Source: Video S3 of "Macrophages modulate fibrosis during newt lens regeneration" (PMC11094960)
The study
The authors make a transgenic Iberian ribbed newt (Pleurodeles waltl) in which the zebrafish mpeg1 promoter drives eGFP, intended as a macrophage and microglia reporter, and study macrophages in tissue repair.

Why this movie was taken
It is part of testing the new line, not of the lens experiments. A living F1 mpeg1:GFP larva received rhodamine-containing glucan-encapsulated siRNA particles (GeRPs) by injection into the brain ventricle (cerebrospinal fluid). The main panel is the spinal cord. Green is eGFP from the mpeg1 transgene; red is rhodamine in the particles. The small inset at lower left is labelled "Intraventricular injection". The white arrow was added by the authors to mark a site of interest. The total recording time is 10 min (label: "10 mins Time-lapse"); there is no running clock, frame interval or scale bar. The first and last file frames look nearly identical, so the file may contain still or repeated sections.

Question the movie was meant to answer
How, if at all, do the eGFP+ cells behave in relation to the injected particles over this period?

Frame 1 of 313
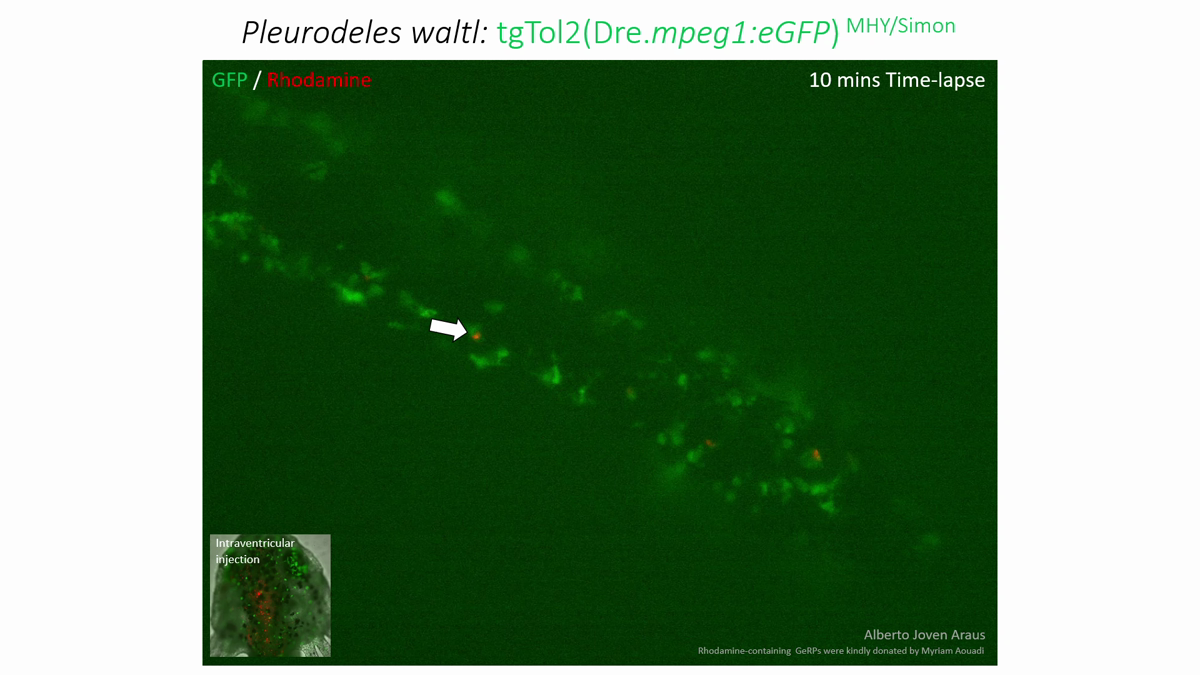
The eGFP+ cells in this living newt larva are probably microglia and macrophages of the spinal cord, the resident phagocytes that survey nervous tissue and clear debris, microbes and foreign particles. The mpeg1 promoter normally drives a pore-forming protein of phagocytes (perforin-2), so eGFP reports candidate identity, and the experiment asks whether these cells also behave like phagocytes. The bait is a glucan shell resembling yeast wall; in mammals, phagocytes recognise such particulate β-glucan through receptors such as Dectin-1, wrap membrane around it with actin and enclose it in a phagosome (PMC10865028). Particles injected into the brain ventricle, where the inset shows rhodamine concentrated along the midline, could reach the cord in cerebrospinal fluid through the central canal.

This opening is a still that resembles the end of the file, so it shows a possible arrangement of cells and particles, not a safe starting point. Many eGFP+ cells lie in loose bands along the cord, compact or irregular with short lobes, though blur would hide fine processes. Rhodamine is confined to a few spots. The arrowed one touches a small eGFP mass, another sits within a nearby cluster, and three more lie farther along the cord: one inside a compact eGFP spot, one off the tip of a small cell, and one at the rim of a round eGFP+ cell. The first and last of those three are natural candidates for uptake, but overlap in one view cannot distinguish a swallowed particle from one on the surface, or above or below the cell.

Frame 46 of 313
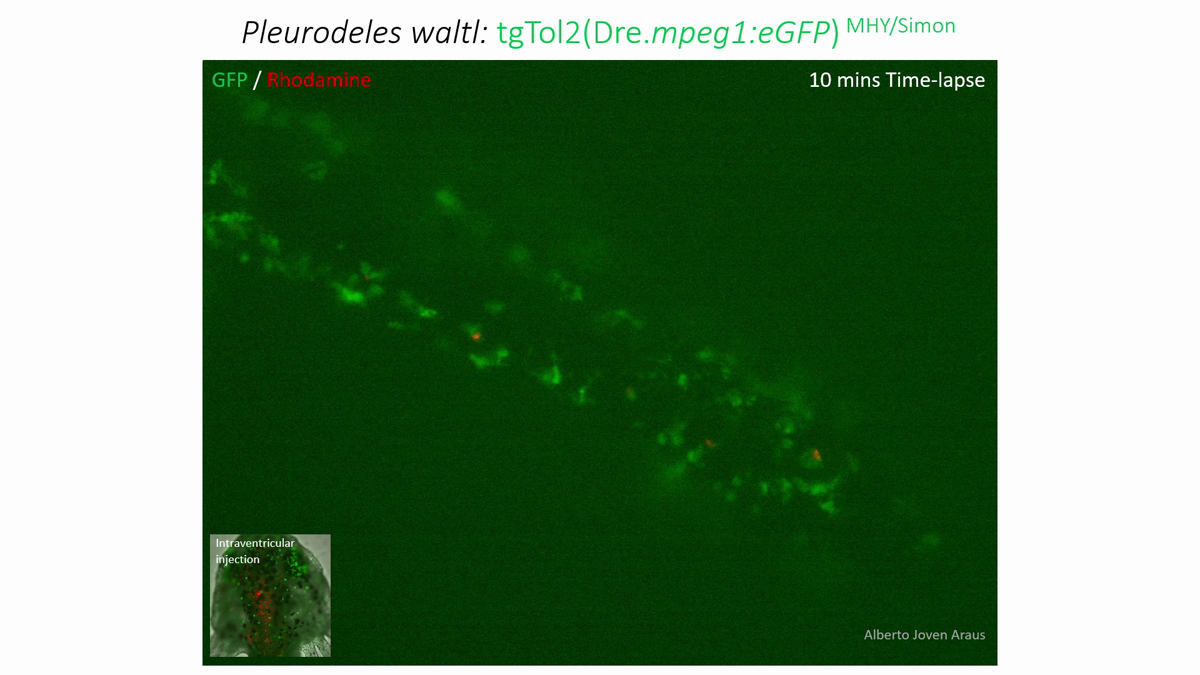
The eGFP+ cells and the particles beside them have not changed at all: the arrowed rhodamine spot keeps its position against its eGFP neighbour, and every cell keeps its outline. This says nothing about how active the cells are, because the opening is one recorded image held on display.

With the arrow now removed, the whole eGFP mass can be seen. It is roughly wedge-shaped, and the particle lies at its narrow end, with the eGFP mostly to one side. That would fit a phagocyte or a process tip holding a particle in a phagosome near its edge, since a filled phagosome displaces the cytoplasm that carries eGFP. It would equally fit a particle stuck to the surface, or lying just above or below the cell, so uptake is unproven. A more telling sign would be the particle moving together with the cell, and how the eGFP came to lie there can be judged only from the time-lapse itself.

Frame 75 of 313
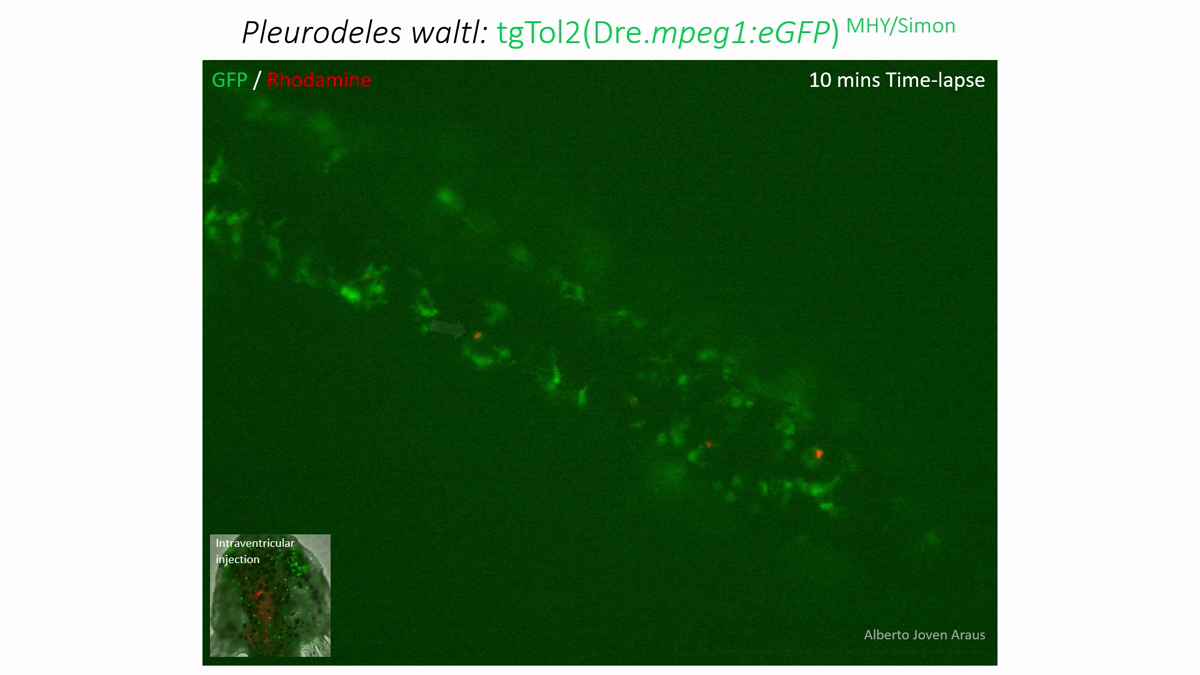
The time-lapse itself now begins, and its first image shows no eGFP+ cell in clear contact with the arrowed particle. The switch from the opening still is a cut, so the different cell shapes are not a living change and no cell has been seen to leave the particle. What matters is the baseline: the rhodamine sits in a dark gap between two eGFP+ neighbours. One is a shallow cup with an arm rising on either side of its opening. The other is a broad crescent with a short tail on its near side, which ends about four particle-widths short of the rhodamine.

Such irregular, lobed shapes are what motile phagocytes would show, and in the zebrafish spinal cord mpeg1-labelled microglia extend and retract processes over minutes (PMC4553390). The cup and the tail could be early reaches toward the particle, but ordinary surveillance could produce the same shapes. Neither attraction nor engulfment can be read from one image.

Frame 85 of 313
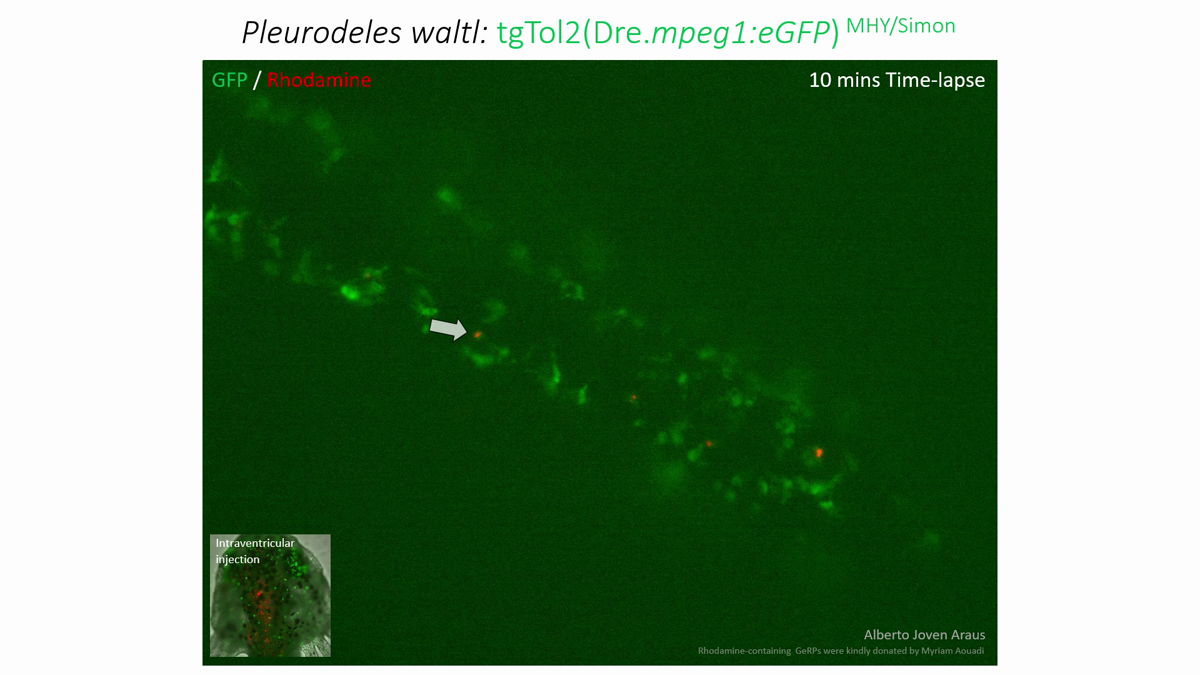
The crescent-shaped eGFP+ cell may be starting to extend its short tail toward the arrowed particle. Between two separately recorded images, its near-side tail lengthens slightly while the cell body stays put, and the space between its end and the rhodamine narrows by about half a particle-width. That is small enough to be uncertain, but local actin-driven protrusion from a stationary body would look like this. The cup-shaped cell still opens toward the particle across a dark gap, so it is not yet a phagocytic cup, the membrane collar that closes around a target it has already touched.

The particle stays almost still although no clear eGFP+ cell body holds it. A loose particle in moving cerebrospinal fluid would be expected to drift or jiggle, so it is probably lodged in tissue, stuck to a surface such as the canal lining, or held by a cell too dim or out of focus to see. A fixed target would leave any encounter to the motility of the phagocytes. The returning arrow marks the site of interest, but is not itself evidence of uptake.

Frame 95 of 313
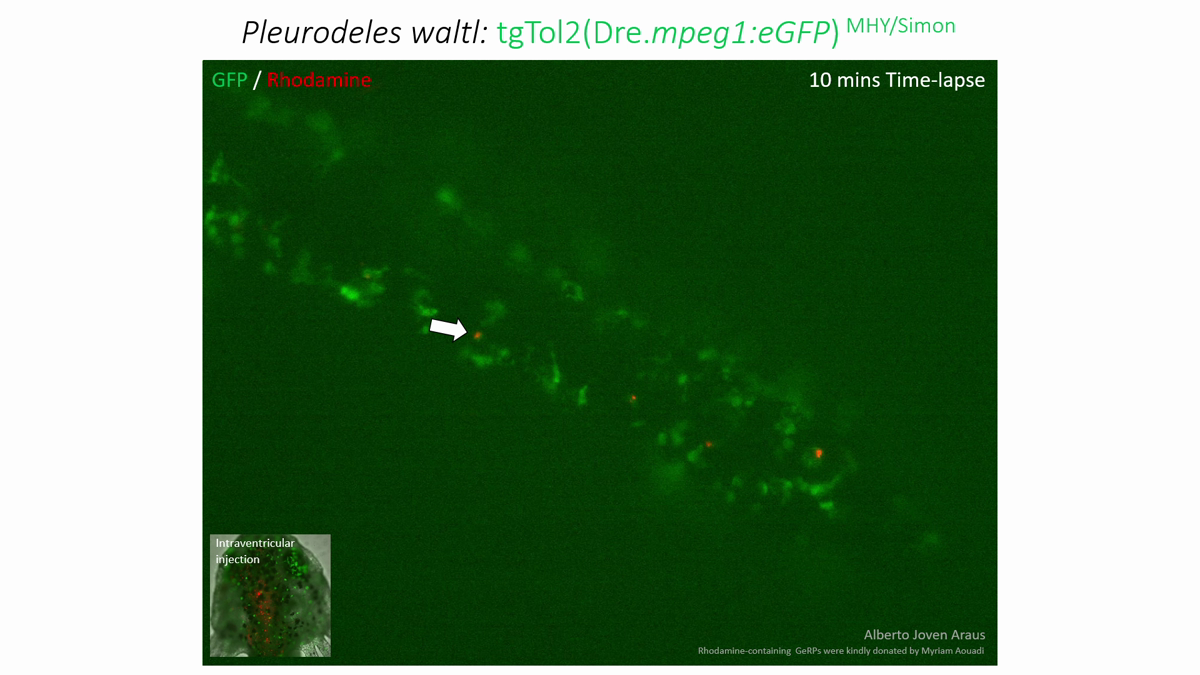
The crescent-shaped eGFP+ cell extends its near-side tail a little farther toward the arrowed particle. The tail's dim leading end advances by about as much as in the previous step, so its gap to the rhodamine has shrunk by roughly a quarter since the first recorded image, while the cell body neither moves nor loses eGFP. Two small steps in the same direction fit a growing process better than flicker, though so dim an end could also be entering focus. The cup-shaped cell opposite goes the other way: its arm nearest the authors' arrow fades and lowers, and its gap stays open.

The other rhodamine spots hold their positions, including one at the tip of an elongated eGFP+ cell and one within the nearby cluster. Particles beside cells and the arrowed one in the gap are therefore equally still, so immobility alone cannot separate engulfed particles from ones lodged in tissue. Phagocytic behaviour remains untested until a cell touches a particle or carries it.

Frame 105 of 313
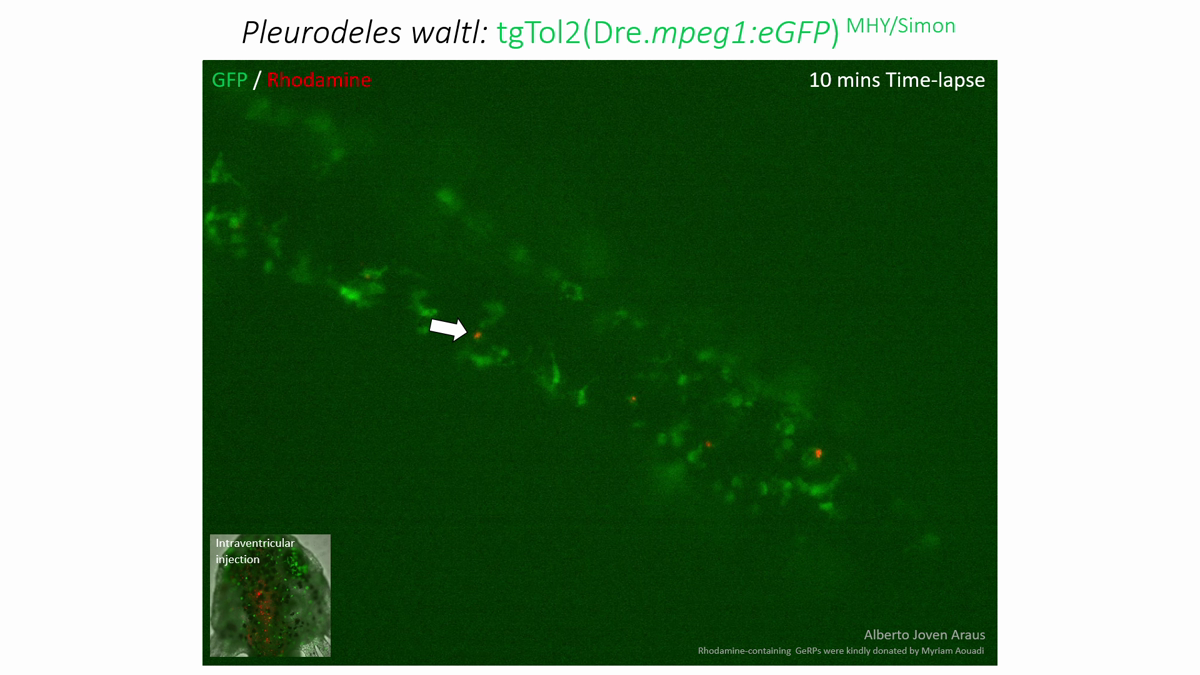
The crescent-shaped eGFP+ cell beside the arrowed particle may be reaching toward it. The faint tail on its near side is now a more distinct, narrow extension ending just short of the rhodamine, while its cell body stays in place. This would fit a microglia-like cell extending an actin-driven process ahead of its body, a way of sampling nearby tissue without migrating. The change is small, and other eGFP+ cells also look slightly crisper, so a shift in focus could be revealing a process that was already there.

The cup-shaped cell opposite keeps its opening toward the particle, with its arm on one side a little better defined, but does not close the gap. The particle itself has not moved, so nothing is yet pulling it. Two cells facing one target could reflect a shared cue from the particle, or simply chance in a crowded row of surveying cells. Continued growth of the extension until it touches the particle would favour a directed response; withdrawal would favour routine probing.

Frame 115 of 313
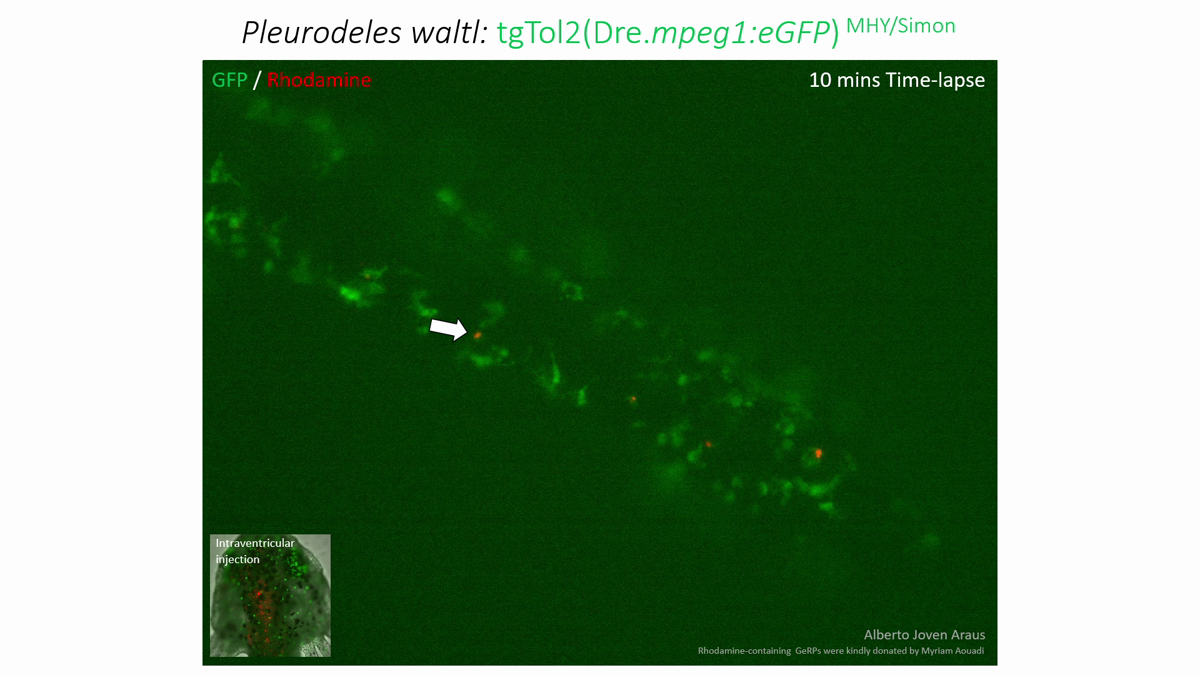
The eGFP+ cells and the arrowed particle show no visible change. The crescent-shaped cell's narrow extension still ends just short of the rhodamine, neither growing to touch it nor withdrawing, and the cup-shaped cell opposite keeps its arms and its dark gap.

Even the faintest cell edges are unchanged, so this is the same recorded image still on display, with no living time passing. It therefore cannot tell a directed reach from routine probing. The earlier evidence stands, because the previous steps were separate recorded images: the particle barely moved while the neighbouring cells visibly changed, which fits an anchored target but does not show what anchors it.

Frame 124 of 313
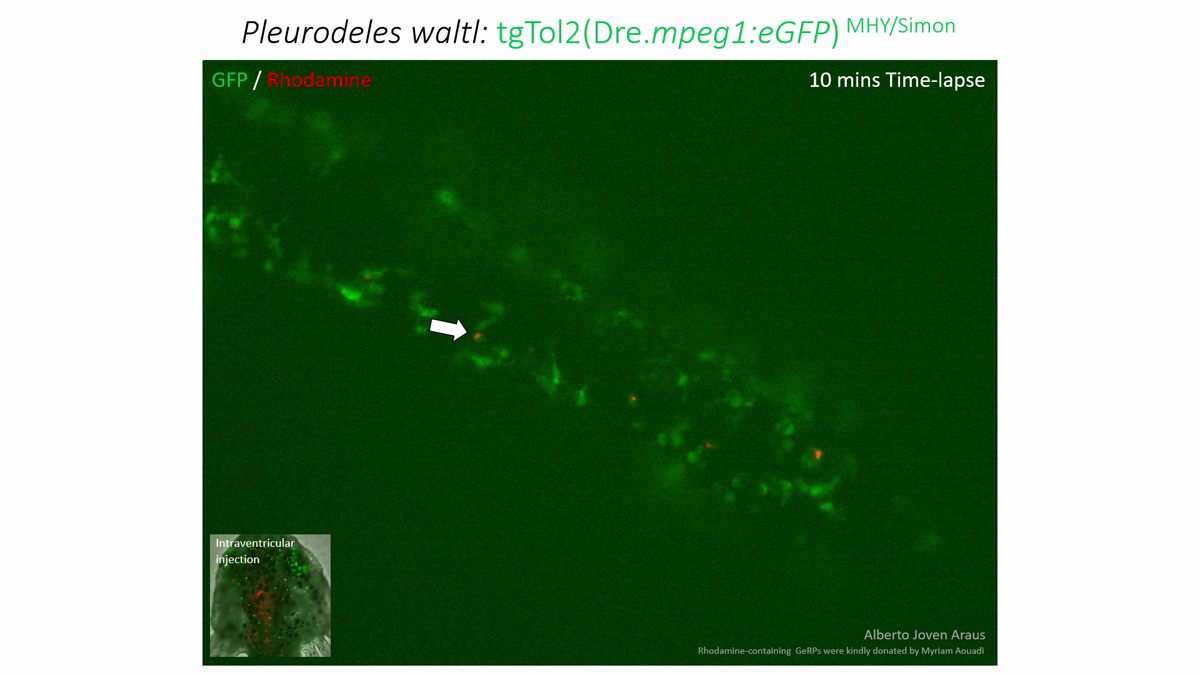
The crescent-shaped eGFP+ cell is probably pushing a process toward the arrowed particle. Its narrow extension is now a brighter, more continuous arm that ends almost at the rhodamine, while the cell body stays put. This is how microglia reach a target in other vertebrates: actin polymerising at the tip drives the process outward, and the soma need not migrate. A glucan shell could guide it, though by direct contact rather than at a distance, so a diffusible cue or chance probing must explain the approach so far.

Growth rather than withdrawal modestly favours the directed response raised earlier. However, contact is not resolved at this blur, and some brightening could come from the arm moving into focus. The particle shifts barely, if at all, so nothing is clearly pulling it. The cup-shaped cell opposite softens along one arm but leaves its gap open, so only one of the two neighbours is advancing. Uptake is still not shown.

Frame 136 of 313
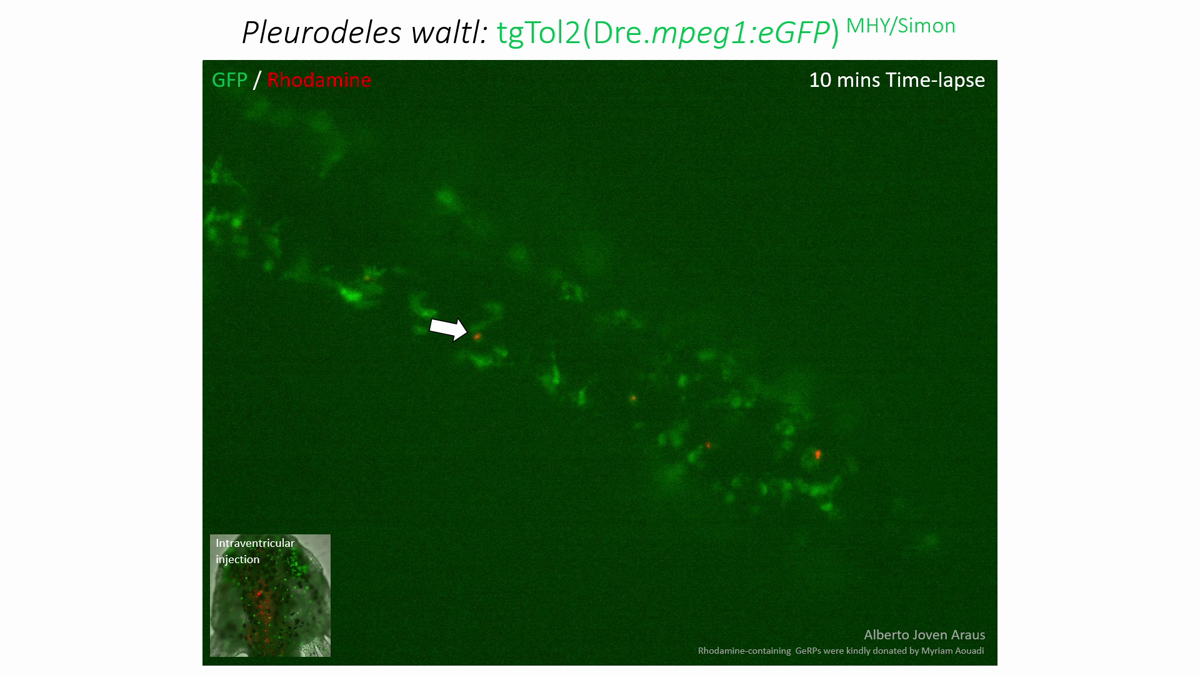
The crescent-shaped eGFP+ cell has brought the end of its arm to the arrowed particle. Over two recorded images the arm advances again and slants along one side of the rhodamine, so no dark gap can now be resolved between them, and the eGFP immediately beside the particle more than doubles. The cell body stays put but has become smaller and carries less eGFP than before the arm grew, as expected if its cytoplasm is feeding the arm. Contact is therefore likely, although a tip passing just above or below would look the same. Steady advance over several images makes brief random probing less likely, but does not show what guides it. The cup-shaped cell opposite still leaves its gap open.

Other eGFP+ cells continue to remodel. The cell behind the arrow forms a smooth hook, and in the nearby cluster a cell shows short finger-like projections beside its own particle, whose signal now overlaps more with eGFP. Farther along the cord, dim eGFP that lay in lobes on either side of a small particle has gathered into a compact spot centred on it. That is how a cell wrapping a particle would look, but overlap in depth would look the same, so uptake remains unproven there too.

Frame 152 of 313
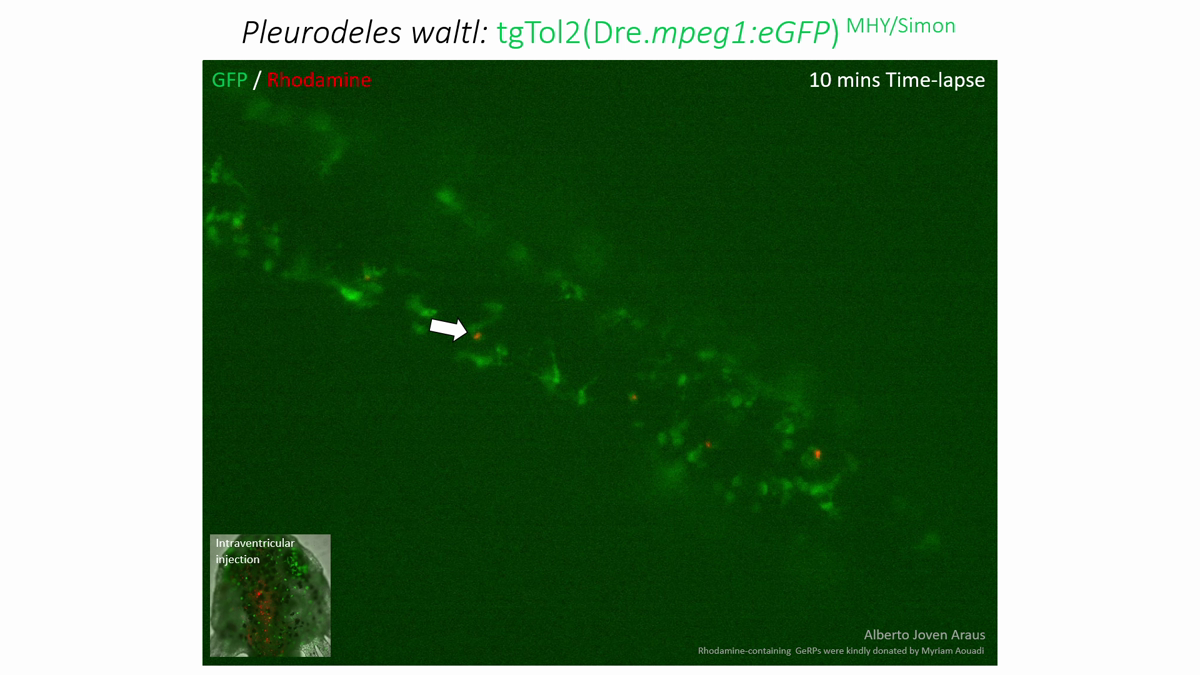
The crescent-shaped eGFP+ cell is now broadening the end of its arm against the arrowed particle. The tip has become wider and brighter on one side of the rhodamine, while the arm behind it stays continuous with a cell body that keeps its place. Cytoplasm is probably moving along the arm into its tip, or the tip is spreading where it meets the target. Persistence fits contact, but no eGFP rim surrounds the particle, and the particle neither moves nor changes shape, so there is no pull or uptake to see. The cup-shaped cell opposite flattens instead of closing in.

Other cells keep reshaping their processes while their bodies stay put, as surveying phagocytes do. Farther along the cord, the elongated cell sharpens its blunt projection into a longer, thin process, probably through local actin assembly. The hooked cell behind the arrow partly straightens, so remodelling is not confined to cells facing the arrowed particle.

